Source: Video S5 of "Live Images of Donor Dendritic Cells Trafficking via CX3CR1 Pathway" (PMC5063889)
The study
The authors transplant hearts from CX3CR1 GFP/+ donor mice (B6 background) into the abdomen of fully mismatched BALB/c recipients, and use intravital imaging to follow donor dendritic cells in the beating graft and in recipient lymphoid tissue. Imaging sessions were at 3, 24 and 72 h after transplant.

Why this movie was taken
It is one of several recordings of the cardiac graft at 72 h, in an isoflurane-anaesthetised recipient. Green is GFP driven by the CX3CR1 promoter, marking donor CX3CR1-expressing cells, which the authors treat as donor dendritic cells. Red is most likely the intravenously injected TAMRA-dextran blood pool tracer; the colour assignment is not stated. Single panel, video-rate confocal fluorescence through a 1 mm lens probe, with suction holding the tissue; some residual heartbeat motion is possible. Imaging depth is at most about 100 µm. No clock or scale bar is visible in the frames supplied; frame interval and playback speed are not given.

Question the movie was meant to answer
Where are the donor GFP+ cells relative to the vessels in the graft at this time, and what do their shape and position do during the recording?

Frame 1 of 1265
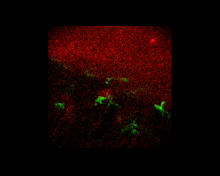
Three days after transplant, this mismatched heart still holds donor CX3CR1-GFP+ cells, and they sit mainly in the tissue beside a broad vessel. Recipient blood perfuses the graft's coronary circulation, and the tracer, probably TAMRA-dextran, fills what looks like a large lumen, perhaps a coronary vein, with a diffuse edge rather than a crisp wall. Weaker tracer patches in the tissue could be small vessels, leaked dextran or out-of-focus signal.

Only donor cells can carry GFP, so these cells came with the organ. The authors treat them as dendritic cells, although CX3CR1 is also expressed by cardiac macrophages and monocytes. In other work, such cells sample their surroundings with processes, and donor dendritic cells that leave a graft can prime recipient T cells; contact with recipient leukocytes inside the graft is another possible route.

Several cells here are branched, with short, irregular arms, as expected of tissue-resident cells rather than round, circulating ones. Others are thin and stretched along the vessel margin, where GFP overlaps the tracer; they may lie against the outer wall, but a single optical plane cannot exclude a position within it or above it. The recording will test whether these cells hold their places, extend processes or crawl.

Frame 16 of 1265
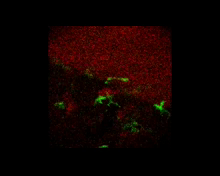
The donor GFP+ cells stay anchored in the graft: each branched cell keeps its position and its main arms, and none crawls along or across the vessel margin. The finer arms beside the central cell look sharper and the thin cell at the margin brightens, but the tracer in the broad lumen dims over the same later frames. A small focus or depth shift in the beating tissue explains this better than process growth or a fall in perfusion. The GFP+ cell now at the tissue edge appeared abruptly and then stayed put, so it was probably brought into view, not migrating in.

The tracer patches beside the central and outlying branched cells persist in place, which favours small vessels or local leakage over noise and suggests a perivascular position for these cells. A single bright body in the lumen is gone by the next view, perhaps a tracer-laden recipient leukocyte or aggregate swept along by flow, though one sighting cannot show its path.

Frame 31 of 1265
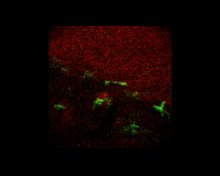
The graft tissue is being moved, and its donor GFP+ cells ride along with it rather than migrating. The thin margin cell, the central branched cell with its tracer patch, and the outlying cells all shift the same way, and the cell at the tissue edge leaves the view, supporting the idea that displacement also brought it in. The shift partly reverses midway and then returns, as expected of heartbeat or breathing under suction. The margin cell moves further than the branched cell beside the vessel, so the tissue probably also deforms or tilts slightly.

The central cell loses its longest fine arm from view in the last frames, while its body and neighbouring tracer patch persist. True retraction is possible, but the coincident displacement makes a depth change more likely. The tracer patch beside the outlying cell fades and recovers, then fades again, so its brightness is a poor measure of flow or leakage here.

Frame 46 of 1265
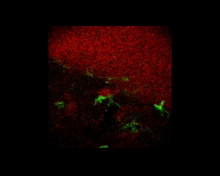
The central donor cell regains its long fine arm almost as soon as the tissue shifts back and the luminal tracer rebounds, which weakens the case for retraction: the arm was probably just out of plane. The graft continues to rock, and when it swings part-way out again mid-interval the margin cell brightens and the edge cell leaves view; both changes then reverse. The margin cell's broken look is therefore probably oblique sectioning of one stretched cell along the vessel wall, not fragmentation. Its GFP is strongest at the start, when luminal tracer is weakest, so the plane probably alternates between wall and lumen; the milder mid-interval brightening comes with the lumen still full.

Tracer appears between the central cell's arms at the outward swing and clears on return, so cell and tracer patch do not move as one unit. Probably the cell drapes over a small vessel that crosses the plane obliquely.

Bright bodies reappear within the lumen in three successive views, at nearby but irregularly shifting positions, then vanish. They could be one slowly moving recipient leukocyte or aggregate, or several passing ones, so simple rapid flow is no longer the only reading.

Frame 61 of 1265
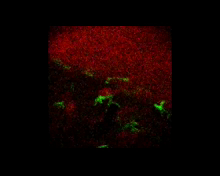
The donor GFP+ cells are carried together toward the lumen in one brief jerk and then return, between quieter stretches in which they hardly move. This motion differs from the earlier swings: its direction is opposite, and the cells shift by more similar amounts, whereas in the swings the margin cell moved about four times as far as the three-armed cell. Near-rigid movement of tissue against the probe explains it better than crawling; a deep breath or slipping suction is a guess. The edge cell moves further into view with the jerk, as expected.

The central branched cell retains its body, its long fine arm and its neighbouring tracer patch throughout, so neither crawling nor lasting retraction is evident.

The margin cell stays faint, with its short hooked end, while the lumen remains nearly full of tracer. This is consistent with the inverse relation I proposed, though tracer changes too little here to test it. Further GFP+ stretches lie along the same boundary, and could be other perivascular cells or processes. No distinct bright body appears in the lumen, so the earlier ones were probably transient passers-by.

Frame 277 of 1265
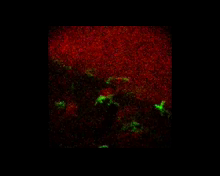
A bright tracer-filled body travels along the lumen early in this stretch, giving the clearest view of flow so far. It is seen on one side of the vessel, pauses near mid-lumen, then crosses to the other side, covering about two-thirds of the field's width in some 27 frames on an irregular, stop-and-go path. It carries no detectable GFP, so it is probably a recipient leukocyte or aggregate rather than a departing donor cell; several bodies in turn cannot be excluded.

The donor GFP+ cells stay put beside this moving blood: after about four slow motion cycles the central branched cell, the three-armed cell and the outlying cells keep nearly the same spacing and main arms. The central cell's slightly shorter-looking fine arm lies within its swings in visibility.

Within one cycle, luminal tracer dims as the margin cell brightens into a continuous strand, then both changes reverse while the edge cell drops out and returns. This fits tissue moving between planes through the lumen and wall, rather than changing perfusion or GFP expression. Tracer again appears between the central cell's body and arms as its long arm fades, then clears. The source, breathing or heartbeat, is unresolved without timing.

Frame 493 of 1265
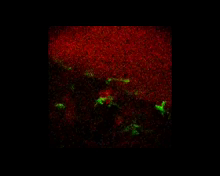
The donor GFP+ cells still occupy the same perivascular sites after about four more slow cycles, so the graft shows residency rather than migration. The central, three-armed and outlying cells keep their spacing and main bodies. The central cell's long arm stays visible through most of the cycle and fades as the tissue shifts away from the lumen, and the edge cell leaves and returns, so neither counts as retraction or emigration.

Tracer now flanks the central cell's body, above it and between its arms, supporting a cell draped over a small vessel. Beside one outlying cell the tracer forms an elongated streak, more like a vessel cut lengthwise than a pool of leaked dextran.

Luminal tracer dims before the tissue's shift and recovers while the central cell is still displaced. That qualifies my single plane-shift explanation: depth and in-plane motion are probably out of phase, or the vessel's filling changes with the pulse. The margin cell's strand brightens together with the dimming, before the shift, as expected of a wall-hugging cell entering the plane through depth motion.

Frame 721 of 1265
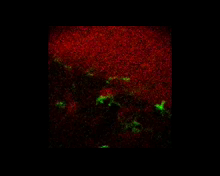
The donor GFP+ cells still keep their perivascular sites and spacing, and when matching points of the motion cycle are compared, their main arms show no lasting extension or retraction. The central cell's long arm and the edge cell, both weak or missing at the displaced end of the cycle, are present again now that the tissue has swung back. One brief jerk carries all the cells toward the lumen and back while the lumen stays full, a smaller repeat of the earlier jerk and outside the regular cycle.

Tracer appears between the central cell's arms mainly while the tissue is displaced, and only above its body otherwise. This fits a small vessel crossing the plane obliquely. The patch beside the outlying cell likewise switches between streak and compact spot, so the lengthwise-vessel reading I gave it depends on phase.

Luminal tracer again dims before the largest displacement and recovers before the edge cell returns, so this offset recurs; out-of-phase depth motion and pulsatile filling both remain possible. The lumen returns to similar brightness without obvious tracer build-up in the surrounding tissue, giving no sign of progressive gross leakage here.

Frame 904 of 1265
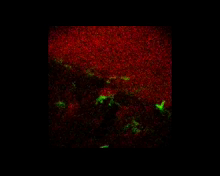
The donor GFP+ cells remain resident beside the same vessels: at matching points in the cycle, the central branched cell, the three-armed cell and the outlying cells keep their spacing and main arms. The central cell's long arm and the edge cell again fade or disappear during a few short swings away from the lumen, about nine frames apart, and then return, giving no sign of lasting retraction or migration.

Luminal tracer falls before those swings, in two steps with a partial rebound between, while the margin cell becomes a bright, continuous strand. Meanwhile the central cell, its long arm and the small tracer patch above it stay in view, so a general loss of illumination or perfusion is unlikely. The change is concentrated at the large vessel and its wall. Perhaps the wall moves in depth as the lumen changes calibre, which would link the two explanations I had kept apart: plane shift and pulsatile filling. The margin cell ends in its earlier broken-looking state, which supports changing optical section over lasting change in cell shape.

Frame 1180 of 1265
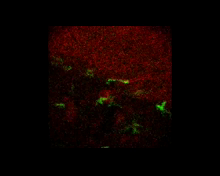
The donor GFP+ cells remain resident beside the graft vessels late in the recording; the central cell keeps its body and long arm, and the three-armed cell holds its place at the vessel edge. Part-way through, during one outward swing, a brief jerk throws all the cells toward the lumen by similar amounts and back, the strongest such jerk so far and again not crawling.

The tissue is now late in another swing: the margin and central cells are displaced further than the three-armed cell, the edge cell has left view and is partly back, and tracer shows between the central cell's arms. This unequal movement indicates local deformation.

The margin cell brightens into a strand as luminal tracer first dips, well before the swing. It weakens again as tracer rebounds and brightens with the next fall, so strand and tracer remain largely inverse. During the swing itself, one tracer rebound leaves the strand bright, so the relation is not exact. The wall probably drifts slowly into focus, while a faster process, perhaps heartbeat-driven movement or filling, modulates the lumen. Breathing could drive the slower swing, but without timing this remains a guess.

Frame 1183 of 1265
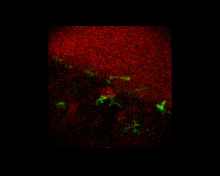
The donor GFP+ cells stay in place while the big vessel's tracer rebounds within three frames, too quickly for leakage and far too quickly for a change in GFP expression. The rise is strongest in the large lumen, whose border with the tissue becomes sharper, while the margin cell's GFP weakens and its strand shifts into the lumen. The optical plane has probably moved from the wall toward the blood, although fuller vessel filling could contribute.

Tracer now lies on both sides of part of the margin cell's strand, with only its hooked end near dark tissue. This qualifies my picture of a cell lying simply along the lumen's edge: it may cover the wall above or below the blood, or lie between adjoining vessels. A neighbouring GFP+ cell changes from an open, patchy outline to a short streak along the border, as expected if a wall-hugging cell is cut at another level.

The three-armed cell hardly moves and the central cell keeps its arm, so the displacement is again uneven, with no sign of crawling.

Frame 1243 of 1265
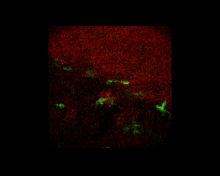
The graft tissue settles, then swings out again, and the donor GFP+ cells are carried and re-sectioned rather than migrating. At first, small after-swings hide the edge cell briefly while the lumen stays full. Luminal tracer then dims stepwise, with a partial rebound, while the cells are almost stationary; only afterwards does the margin cell shift toward the tissue, in repeated excursions about nine frames apart, and lose most of its hooked shape. It brightens already with the dimming. That order repeats the earlier lag between dimming and displacement. The margin cell again moves furthest and the three-armed cell least, as expected of local wall deformation, and the interval ends with the tissue displaced.

The tracer below part of the margin strand largely disappears, leaving the cell on the lumen's border again, and its neighbour returns to an open, patchy outline. This favours cells on a sloping wall of one large vessel over my alternative of a cell between adjoining vessels.

The central cell's long arm fades as tracer appears between its arms, while the three-armed cell's fine trailing process becomes clearer. Such opposite changes during one swing probably reflect different depths, not coordinated retraction and extension.

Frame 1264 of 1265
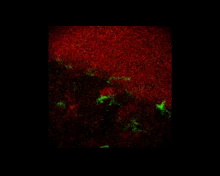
The donor GFP+ cells finish the recording at their perivascular sites, carried by a fast rocking of the vessel wall, about every nine frames, on top of the slower swing. The margin cell rises toward the lumen as tracer brightens, drops back as it dims, then rises again within a few frames. In this fast component dimming and wall displacement largely go together, whereas in the slow swing displacement lagged, so the two rhythms probably move the plane differently. Heartbeat could drive the fast component, but there is no clock to test this.

At the end the margin cell is thin and faint, with tracer beneath its strand and its hook restored, as before. This recurrence supports repeated sectioning of one cell on a sloping wall. The central cell regains its long arm as tracer between its arms clears, and the edge cell flickers in and out with the rocking before it is back in the final view.

Across the recording, the movie shows stable, perivascular donor cells with no clear crawling, lasting retraction or departure. The elapsed time is unknown, so slower migration remains possible, and encounters with unlabelled recipient leukocytes would go unseen.

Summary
Three days after transplant, donor CX3CR1-GFP+ cells persist in the graft beside what is probably a large coronary vein and smaller perfused vessels. Tracer, probably TAMRA-dextran, marks recipient plasma. From frame 1 to frame 1264 the margin, central, three-armed and outlying cells keep their main shapes; at matching phases most spacings between them change by about 1% or less, so the population behaves as resident.

What changes is the mechanics of the living organ. Luminal tracer dims and recovers about 20 times, every 54–60 frames early and 63–75 later. The margin cell's GFP brightens as tracer dims. Tissue then swings away from the lumen, typically 6–9 frames later, and faster excursions about nine frames apart ride on it. As the wall moves, the margin cell alternates between a bright strand (frame 1180) and a fainter, hooked one (frame 1264), and the central cell's long arm comes and goes. These reversals fit changing optical section. Three brief jerks (near frames 52, 577 and 1012) carry all cells the other way, toward the lumen.

Tracer-bright bodies without detectable GFP pass through the lumen only in about the first 110 frames, most clearly at frames 79–106. Luminal tracer returns to similar brightness, without obvious build-up in the tissue. GFP fades by about a fifth in the central and outlying cells but not in the three-armed cell, so slow focus drift is more likely than falling expression.

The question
The movie answers partly. Position is fairly clear: GFP+ cells lie along the large vessel's border and beside small tracer patches (frames 1, 46, 493, 1264), with no GFP+ cell seen travelling in the lumen. The study's companion 72 h recording of a rounded, moving GFP+ cell (Video S2) shows a different behaviour. A single plane cannot prove that each cell is outside the endothelium, or that every patch is a vessel.

Branched cells show no clear crawling, lasting retraction or departure, and the margin cell stays elongated. The edge cell, absent in frames 1 and 493, present in 46 and 1264 and partly in view at 1180, moves in and out with the tissue. Without a clock or scale, slow migration and subtle process movement remain unresolved. GFP alone cannot confirm dendritic identity: in normal mouse heart macrophages predominate, dendritic cells are sparse and CX3CR1+ monocytes patrol inside vessels (PMC7010807).

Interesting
The slow rhythm lengthens during the recording. If acquisition and playback were both near 30 frames per second, each cycle would last about 1.8–2.5 seconds, plausible for recipient breathing under isoflurane, perhaps slowing. The fast excursions would then recur about every 0.3 seconds, or faster if frames between those examined hide some, as a graft heartbeat might. The lengthening is fairly certain, the causes guesses. Simultaneous respiration and graft ECG recordings would test them.

Donor cells take thin forms along the large vessel and branched forms in the tissue, though the branched three-armed cell also touches the vessel's border. These could be distinct populations, such as perivascular macrophages and dendritic cells, or one type shaped by its site. The difference is moderately certain, given oblique sectioning. Three-dimensional stacks with CD64, MerTK, CD11c and CD26 staining would help.

The central cell probably drapes over a small vessel: tracer above its body persists, and tracer between its arms appears with displacement (frame 493). That could place it to sample plasma or meet arriving recipient leukocytes; some CX3CR1-GFP+ cardiac macrophages do take up intravenous dextran (PMC4069267), so uptake by cells could also contribute to a patch. Contact is moderately likely, the function speculative. Endothelial labelling, dextran-uptake assays and labelled recipient T cells would test this.

